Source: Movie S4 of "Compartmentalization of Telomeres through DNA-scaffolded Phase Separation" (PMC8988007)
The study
The authors purify human shelterin proteins from insect cells, mix them with DNA in the test tube and image the assemblies that appear; separately, they examine telomeres in living human cells.

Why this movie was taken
To compare the physical behaviour of three protein preparations, each mixed with 2.5 µM of a short telomeric DNA (8 double-stranded and 3 single-stranded repeats). There are no cells. Left: 22 µM TRF2. Middle: 44 µM TRF1. Right, labelled Shelterin: 4.5 µM five-component complex (TRF1, TRF2, TIN2, TPP1, POT1). Bright bodies are protein-DNA condensates, shown in greyscale; the fluorescent label used in each panel is not stated for this movie. TIRF microscope, 4.3 frames per second, looking at material near the coverslip. Each panel has its own clock: 0 to 67 s (left), 0 to 64 s (middle) and 0 to 232 s (right). Scale bars 8 µm; magnification differs between panels.

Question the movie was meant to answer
How do the bodies in each preparation behave over time, in shape, position and relation to their neighbours, and do the three preparations differ?

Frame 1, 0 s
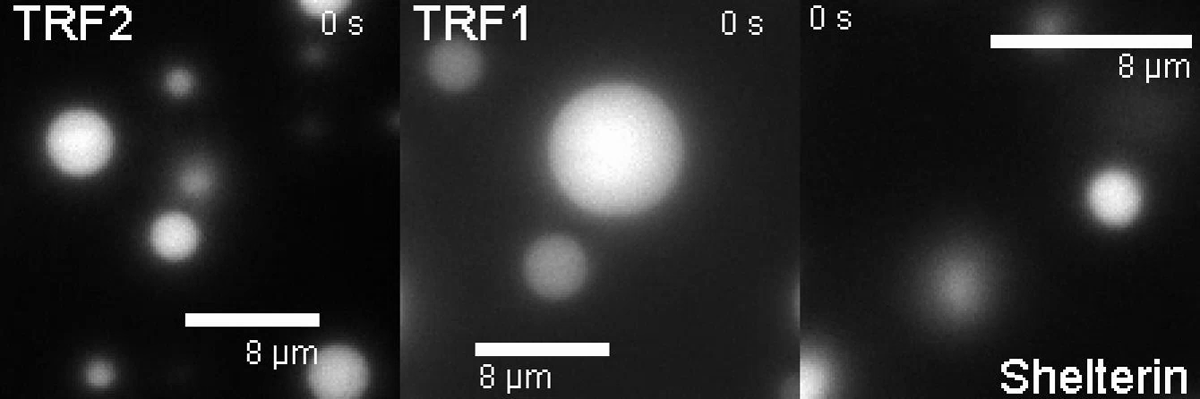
Shelterin normally coats the TTAGGG repeats at human chromosome ends. TRF1 and TRF2 each bind the double-stranded repeats as dimers through Myb domains, POT1 with TPP1 holds the single-stranded overhang, and TIN2 bridges the two sets. Dimers that can grip more than one site, together with flexible charged regions, offer many weak contacts, so protein and DNA can probably crosslink into a dense phase separate from the dilute solution. The experiment asks how that phase behaves physically. A liquid should relax to a sphere and fuse with neighbours that touch it, whereas a gel or solid should keep irregular shapes or stick without merging.

All three preparations have already condensed by their zero time. TRF2 forms round bodies up to about 4 µm across, TRF1 has one near 8 µm beside others of about 4 µm, and the sharp shelterin body is about 2 µm. Their smooth, circular outlines suggest surface tension acting on a fluid, though a still frame cannot exclude droplets that have since hardened. The hazy shelterin body in the close-up probably lies above the focal plane, so its soft edge says nothing about its structure. Several bodies sit close together, but no merging is evident yet. Protein concentrations differ, so size alone cannot rank the proteins.

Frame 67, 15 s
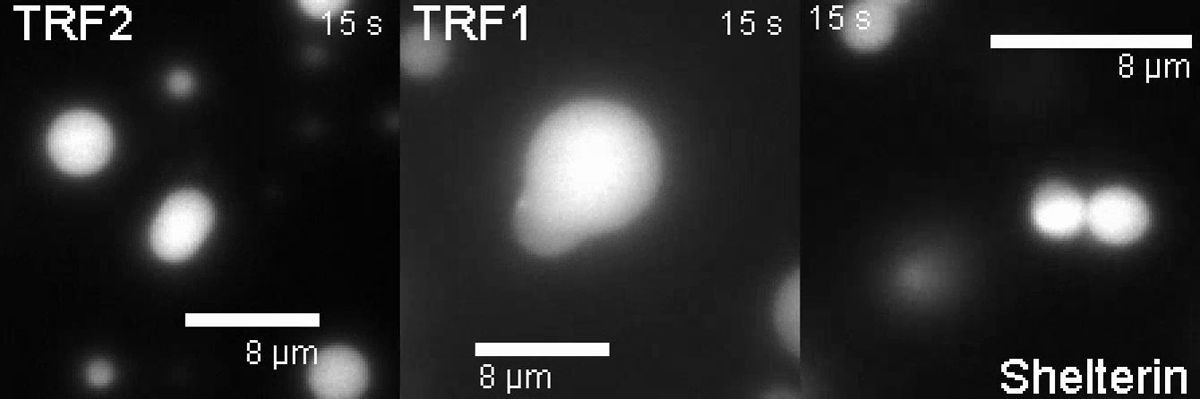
TRF2 and TRF1 condensates are behaving as viscous liquids, while touching shelterin condensates have so far kept their separate shapes. In TRF2, a body drifts into the focal plane and meets its neighbour within a few seconds. A neck opens by about 7 s, and by 15 s the pair has become a single smooth oval. The smaller TRF1 body reaches the large one at around 7 to 10 s and by 15 s has partly flowed into it as a bulge. Surface tension probably drives both mergers, as protein-DNA contacts break and re-form, letting molecules rearrange.

In shelterin, a second body is already haze beside the sharp one in the first seconds. By about 5 s, while still blurred, it lies 2.3 µm away, centre to centre, and that spacing then stays the same to 15 s. The two had therefore probably joined before they could be seen clearly. The pair swings round by some 70° as a unit, yet a sharp cleft remains, whereas the TRF2 centres closed by about a third within a few seconds of contact. Bodies this small should relax faster if the material were equally fluid. The extra TIN2, TPP1 and POT1 links may slow rearrangement, though early contact cannot be dated.

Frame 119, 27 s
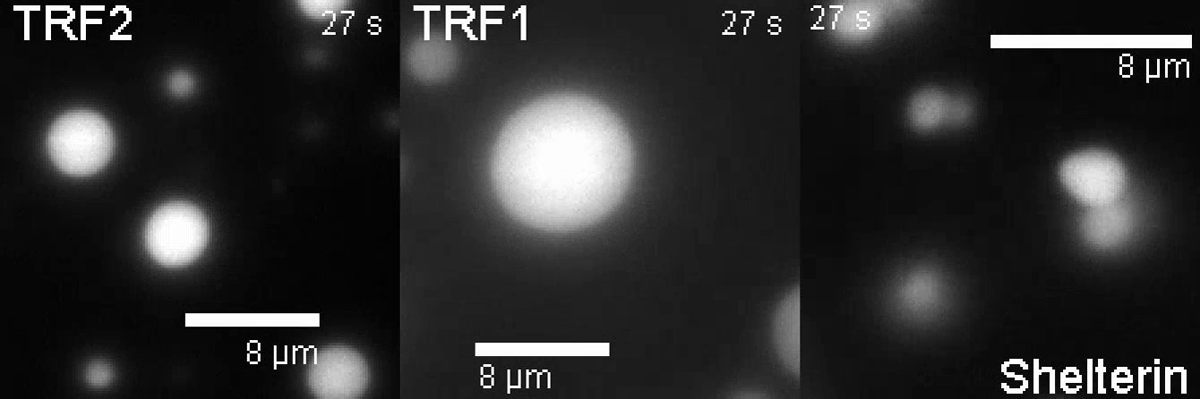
TRF2 and TRF1 condensates almost complete their fusions, whereas shelterin bodies stay joined without merging. The TRF2 oval shortens smoothly and is only about 8% longer than wide by 27 s, at roughly 4 µm across. The TRF1 bulge is drawn in quickly up to about 19 s, then the remaining oval slowly rounds into one body of about 8.5 µm. This slowing is expected of a viscous liquid, because the driving curvature fades as the surface evens out. In both, the remaining ovalness falls about threefold in some 9 s, although the TRF1 droplet is twice as wide, so TRF1 may flow more easily for its size. Molecules on both sides must exchange partners to allow such flow.

The shelterin pair tumbles together, one partner tipping out of focus, yet a notch still separates them over 20 s after apparent contact. Their joint motion favours real adhesion over chance overlap in depth. The pair is probably a cluster of at least three, since one member showed a second lobe at 15 to 17 s and the sharper body now looks elongated. Another small doublet drifts into view, so clustering may be common. Shelterin's contacts probably bind surfaces together but rearrange too slowly for rapid fusion.

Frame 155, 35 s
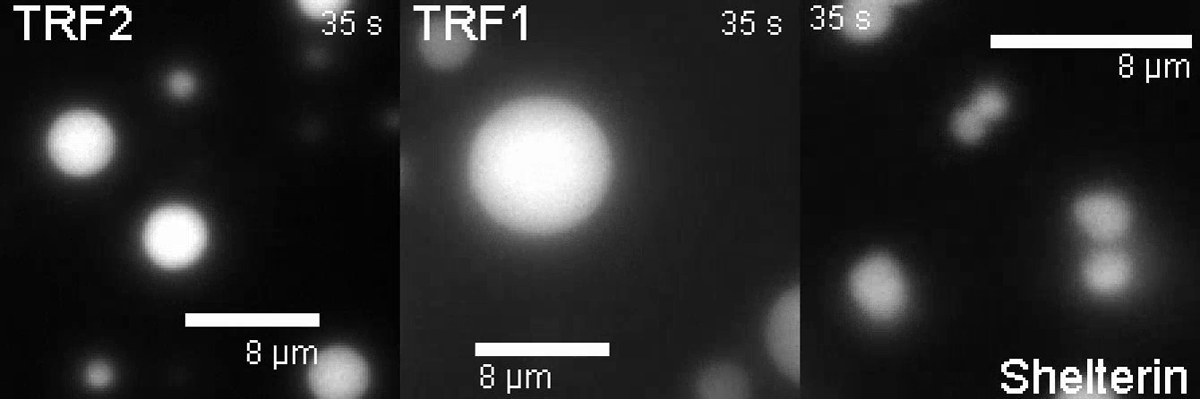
Shelterin condensates now behave as adhesive bodies that hold their shape, while TRF2 and TRF1 settle to rest. The small shelterin doublet turns end over end through well over 90° in 8 s and keeps two lobes about 1 µm apart whenever it lies flat, so they are physically joined rather than overlapping in depth. Such tumbling is expected of Brownian motion for a particle this small. If it were as fluid as TRF2, lobes only about 1.5 µm across should have rounded up within this interval.

The larger pair tips so that one partner leaves focus around 30-33 s, then returns still cleft, some 30 s after apparent contact. Its other member looks egg-shaped or round as it turns, and a third body, now sharp, is also slightly oval, so surface tension is not quickly rounding them. Slow fusion or arrested partial fusion both remain possible.

The merged TRF2 droplet loses its last ovalness, from about 8% to under 3%, and the merged TRF1 droplet comes within about 5% of round, as expected once surface area is nearly minimal.

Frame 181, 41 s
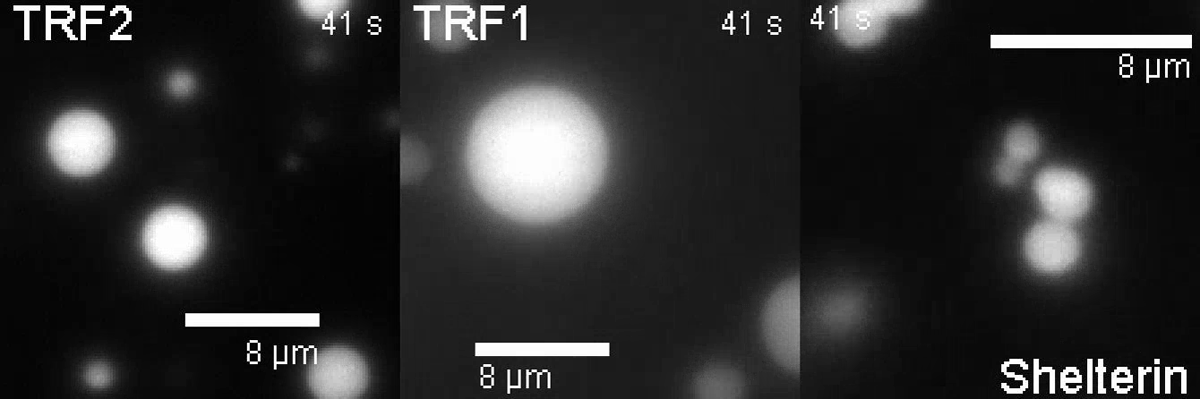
Shelterin condensates are still meeting by diffusion and building a larger cluster without merging. The small doublet and the larger pair close a gap of about 6 µm (centre to centre) to just over 2 µm. By 41 s the doublet lies almost against one partner, though a dim gap means contact is not yet certain. Both assemblies turn on the way as single units and keep their waists.

At 41 s both partners of the larger pair are in focus together, each about 2 µm across and nearly round. Some 36 s after apparent contact their waist is still only about two-thirds of a lobe's width, much as at 15 s. Their centres are about 2.0 µm apart, against 2.3 µm then, so they either lie tilted or have begun to sink together very slowly. The egg shape noted earlier therefore may partly reflect viewing angle. Rounded bodies that resist merging could mean they formed as fluids and later stiffened, or that they relax very slowly. The separate third body drifts out of focus, so it is free in solution.

TRF2 droplets stay round and nearly motionless, probably resting on the glass. The merged TRF1 droplet drifts slightly but remains spherical.

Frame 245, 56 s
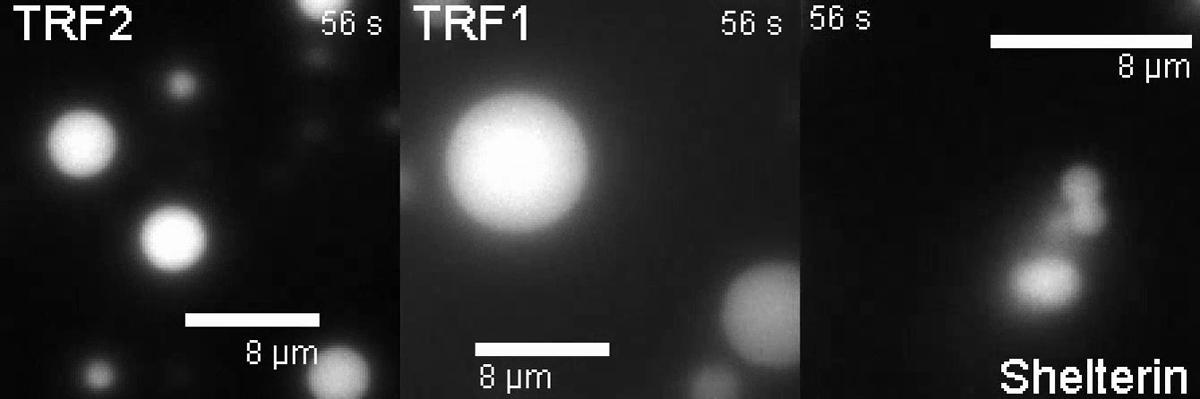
The shelterin doublet sticks to the larger pair but does not merge with it, so the condensates now form a cluster of at least four lobes. The dim gap at 41 s closes by about 44 s, when one small lobe meets the nearer large body. For the next 12 s the members drift together and the doublet keeps its waist. The middle body defocuses around 49 s, and its haze passes from one side of the line between doublet and far body to the other. This is probably the cluster rolling as one roughly rigid unit, though a flexible joint is possible.

The far body, nearly round at 41 s, becomes a sharp oval of about 2.6 by 2 µm as the cluster turns. It is therefore probably elongated and was seen end-on earlier, perhaps from an incomplete fusion. Multivalent contacts probably re-form across touching surfaces, while the interiors rearrange too slowly to round up.

TRF2 droplets are unchanged. TRF1 droplets drift as spheres without new contact, so no further fusion is tested.

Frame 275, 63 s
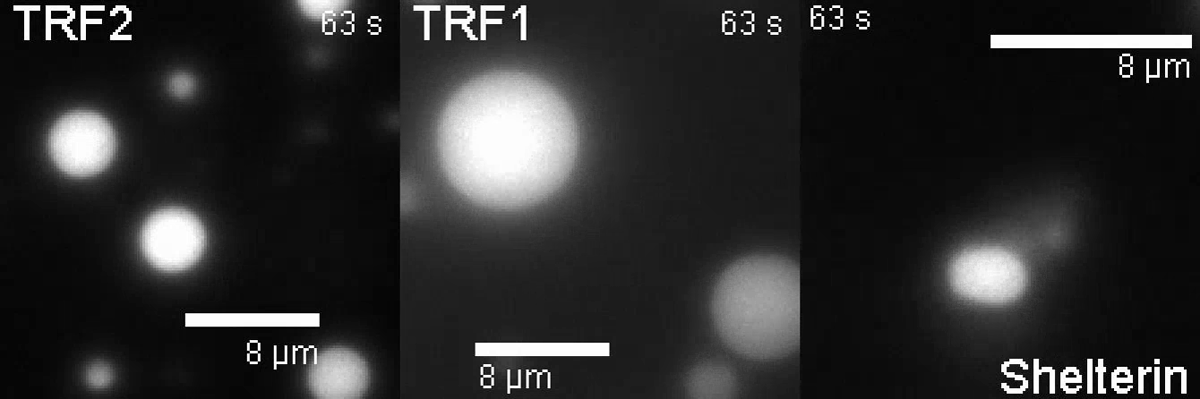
The shelterin cluster now turns like one roughly rigid body, which favours a solid-like joint over a flexible one. Between about 60 and 63 s, the line from the oval body to the doublet swings by about 35°. The oval's own long axis turns in the same direction by a similar amount, while the near lobe stays about 3 µm from its centre. Free lobes or fluid necks would let these parts turn independently. The doublet leaves focus around 59-60 s, reappears near 62 s still two-lobed, then fades again, so the cluster is also rocking in depth. The middle body is only haze here, so its own contacts cannot be judged.

The oval, in sharp focus, stays about 1.3 times longer than wide throughout, supporting true elongation and very slow relaxation. Shelterin's extra crosslinks probably limit rearrangement.

TRF2 droplets stay round and still. Two TRF1 neighbours drift to within about 0.3 µm of each other at 60-61 s, then reopen a gap of about 1 µm by 63 s. Even droplets that can fuse therefore pass closely without doing so, perhaps because a thin layer of solution or a difference in depth kept them apart.

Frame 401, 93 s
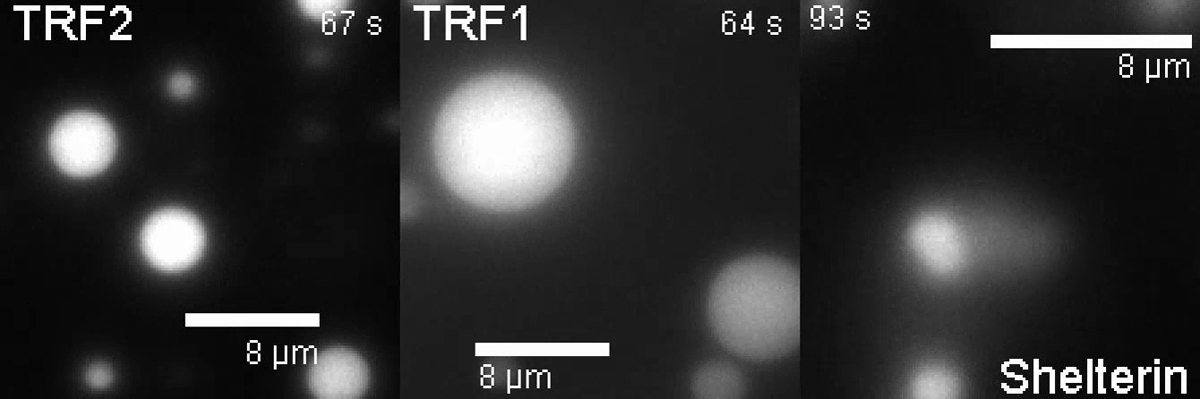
The shelterin cluster keeps its architecture as it turns, which strengthens the case for solid-like joints. Between 78 and 88 s the line from the large end to the doublet swings by about 25°, and the doublet's own axis turns by about as much in the same direction. Its lobes stay round and roughly 1 µm apart, still unmerged some 44 s after the doublet joined the cluster. A smaller, blurrier lobe links the doublet to the large end.

By 88-90 s that large end shows a dimmer and a brighter disc side by side, so it probably holds two bodies. This weakens my earlier reading of the oval as a single elongated condensate. The bright, level strip crossing the large end and the linking lobe at 81-83 s is weaker evidence, since it runs through several members and is gone by 85 s; uneven illumination is likelier there. Round lobes that do not coalesce probably mean that shelterin's crosslinks hold the surfaces together while material exchange between bodies is very slow.

By 93 s most of the cluster has tipped out of focus, and another body lies about 6 µm away, without contact. The TRF2 and TRF1 recordings have ended at 67 and 64 s with no further fusion, so they test nothing more.

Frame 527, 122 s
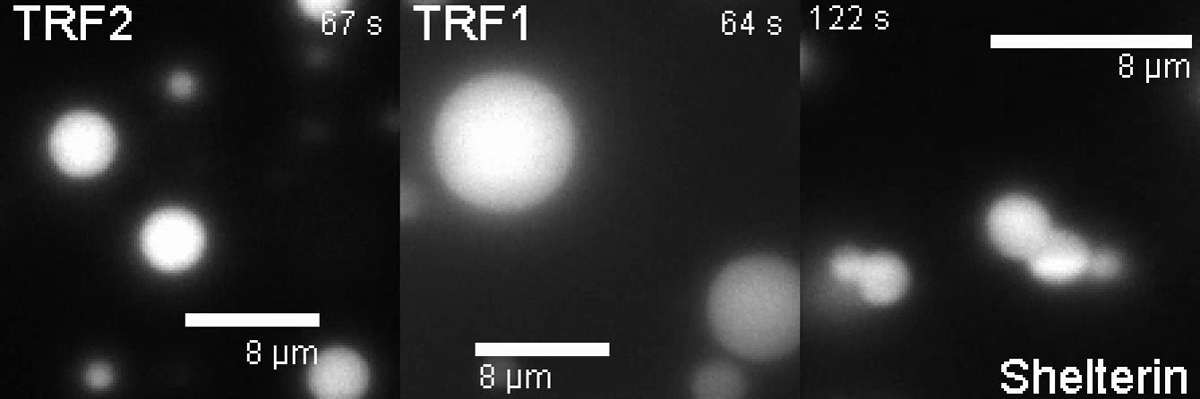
Shelterin condensates persist as an adhesive cluster rather than a coalescing droplet. As the cluster rolls back into focus by 97 s, it shows three large lobes plus the small doublet, so it has at least five members. The doublet's notch is still clear at 112 s, nearly 70 s after it joined. The three large lobes further support reading the earlier oval as two bodies in line.

Bright strips cross several members at 97-98 s and again at 113-117 s, and by 122 s a bright lens marks the body beside a round one about 2.4 µm across. These patches lie nearly level however the chain is tilted, and come and go within seconds. They therefore probably reflect light entering from one direction, perhaps guided through neighbouring condensates, and not protein-DNA flow.

A separate assembly passes beside the cluster's large end at 100-101 s, about 2 µm centre to centre, then moves off without attaching. A compact bright spot at 107 s, it proves to be an unequal doublet by 112 s, so it was probably viewed end-on, and it keeps its waist through 122 s. Sticking without rounding in independent assemblies suggests that slow rearrangement is a general property of shelterin's crosslinked network.

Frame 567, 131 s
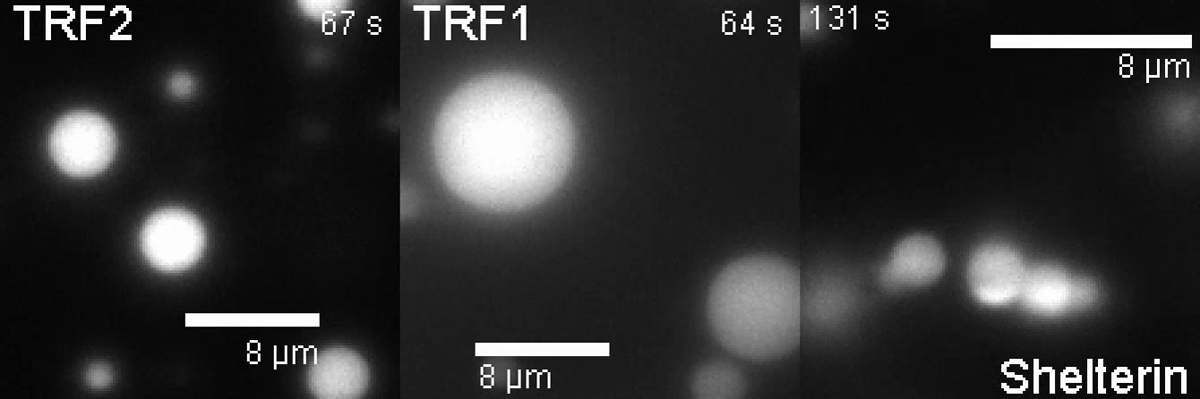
Shelterin assemblies are meeting again by diffusion, and each keeps its lobes as it tumbles. The separate unequal doublet closes on the cluster's large round body from about 5.7 to 3 µm, centre to centre. A dark gap of roughly 1 µm remains at 131 s, so they have not touched. Its earlier drift away was therefore just part of a random walk. Its small lobe swings from one side of its partner to another, crosses over it near 130 s and reappears, which flow into one drop would not allow.

The cluster's large body looks elongated at 126 s but round again by 128 s, a reversal that fits one member passing behind another as the cluster rolls. The bright lens on its neighbour fades and returns, and at 124 and 131 s a bright crescent appears along the lower rim of the large body, level with the lens although the chain itself slopes. One level strip catching two members points to directional illumination of the condensates rather than to fusion or flow. Probably the crosslinked network still exchanges partners too slowly to coalesce.

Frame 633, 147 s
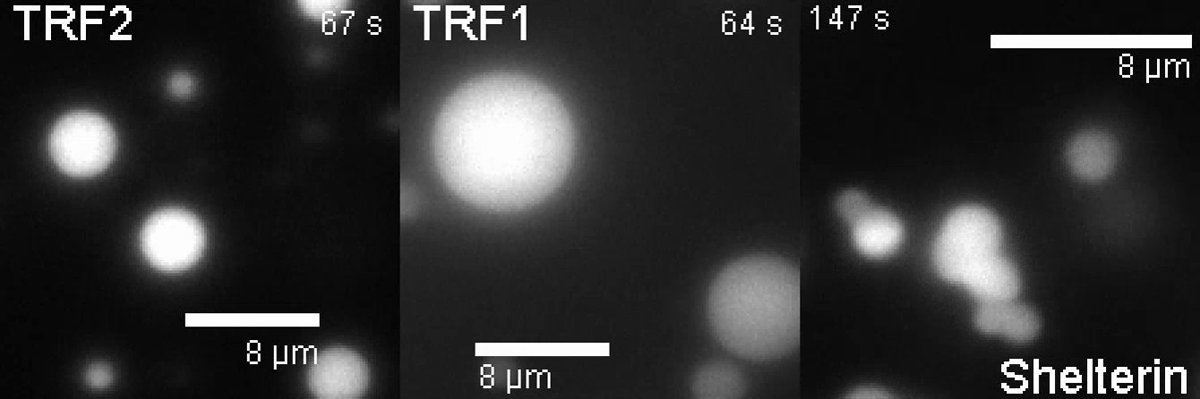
Shelterin condensates remain adhesive, with their lobes still distinct, and this interval includes a near miss rather than a new attachment. The unequal doublet comes closest to the cluster at about 136 s, roughly 2.7 µm centre to centre with only a thin dark gap, then is back at 3.6-3.8 µm from 139 s on. Crosslinking therefore probably needs surfaces to touch, and nothing visibly pulls them together at a distance.

The cluster swings by about 50° while its members keep their order. The doublet at its tip, blurred for several seconds, returns with its notch clear by 147 s, over 100 s after joining. Its axis turns much less than the chain and now juts out at an angle. That could be rolling in depth, but it slightly weakens my case for a fully rigid joint.

A lone body of about 2 µm comes into focus as a disc, consistent with condensates that form as fluid and then rearrange very slowly.

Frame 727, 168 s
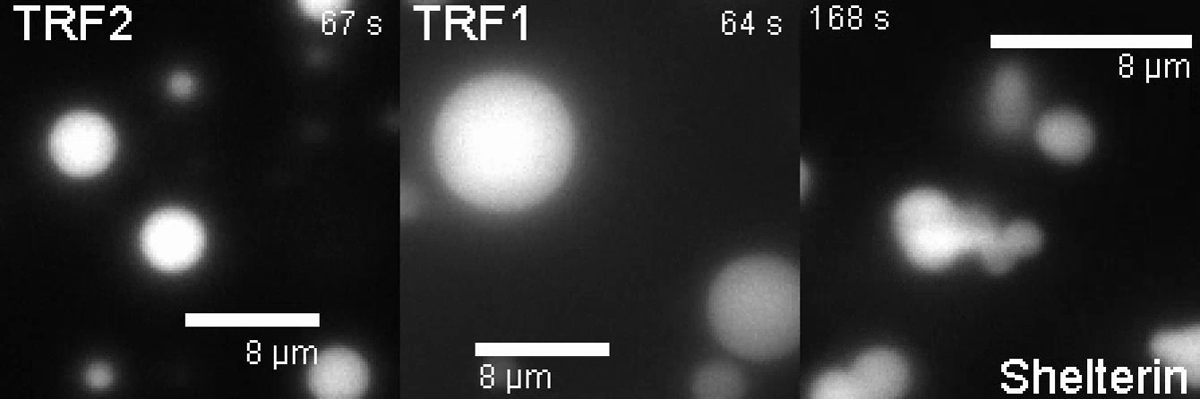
The shelterin cluster still turns as one roughly rigid unit, which restores some of the case for solid-like joints that I weakened at 147 s. The chain swings by nearly 50°, and the tip doublet's axis turns about as much in the same direction. The doublet looks like a single lobe at about 154-159 s, then shows both lobes again from 160 s, at an angle to the chain by 161 and 168 s. Rolling in depth explains this better than a bending joint. Its lobes remain roughly 1 µm apart, over 120 s after it attached.

The large end shows two notched bodies at 161 s, one bright, nearly round profile at 165 s, and two lobes again by 168 s. Overlap in depth fits this reversal; fusion does not. Crosslinks probably hold the surfaces together while exchange between bodies stays too slow for coalescence.

The lone disc of 147 s grows a side lobe at 148 s, so it is an unequal, unrelaxed body that had been seen end-on, and it no longer suggests that condensates round up as fluids. The unequal doublet drifts to the field edge without attaching. Another lobed assembly enters below the cluster, so unmerged clustering is not peculiar to one group.

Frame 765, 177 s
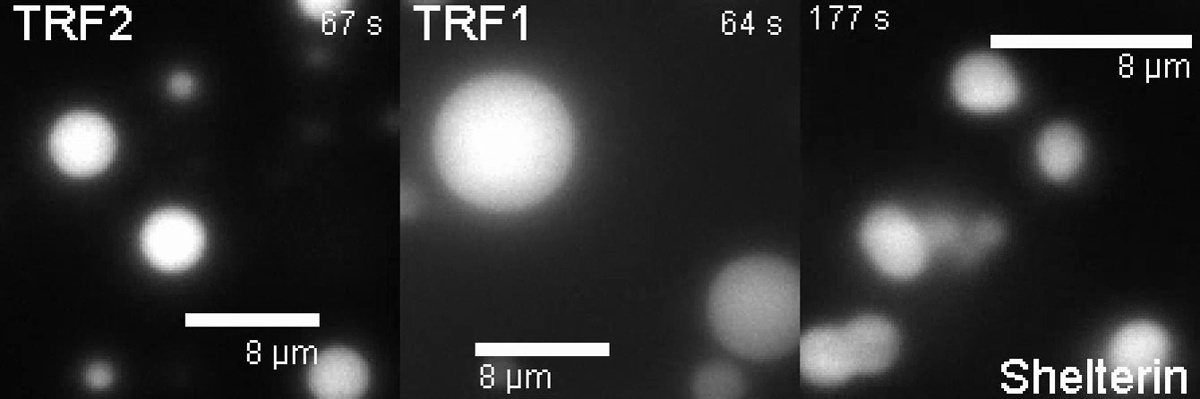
The shelterin cluster rocks in depth without coming apart or merging. Its large end blurs at 172-173 s while the doublet stays in focus. By 177 s the large end is sharp and the doublet has faded, so the chain tips like a seesaw. The doublet's notch is still visible at 176 s, over 130 s after it attached. This fits crosslinks that hold surfaces together but rearrange too slowly for coalescence.

A lone body of about 2 µm gives cleaner evidence. Its smooth outline is slightly oval, and the long axis turns from nearly level at 170 s to upright at 177 s. It is probably truly elongated, perhaps an old partial fusion. Its hazy two-lobed neighbour, probably the same unequal body that looked like a disc at 147 s, passes within about 2.4 µm (centre to centre) but separates, probably at another depth; it then seems to tip upright and sharpen into an oval. One condensate can thus look round, lobed or oval as it turns, so a round outline alone does not show a relaxed fluid. The assembly below the cluster keeps its waist throughout.

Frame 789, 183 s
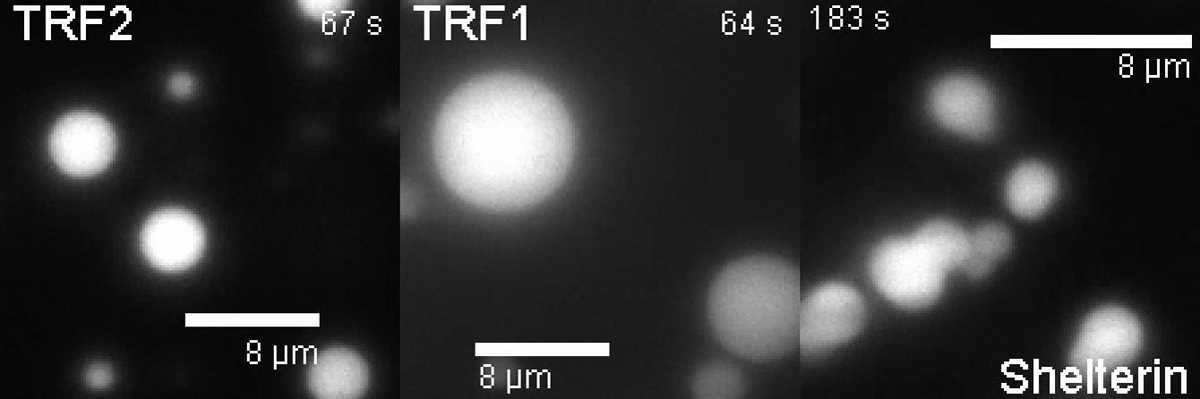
The shelterin cluster rocks back to level with its architecture intact, nearly 140 s after the doublet attached. The doublet blurs almost to haze at 178-179 s while the large end stays sharp. It reappears with two lobes by 180 s, and by 183 s the large end, middle lobe and doublet are all well defined, in the same order and still notched. The large end brightens as the middle lobe sharpens, perhaps because bodies overlap in depth or are lit unevenly; the unchanged notches argue against material flowing between them.

Diffusion is also setting up another possible attachment. The nearby free oval body closes from about 4.3 to 2.5 µm from the doublet's outer lobe (centre to centre), but a dark gap remains, so crosslinking is not yet tested. The other free body has an egg-shaped outline whose tapered side turns from sideways to downward. It is therefore probably an unequal pair or an unrelaxed partial fusion, again pointing to slow rearrangement. The two-lobed assembly below keeps its waist until it starts to leave the field.

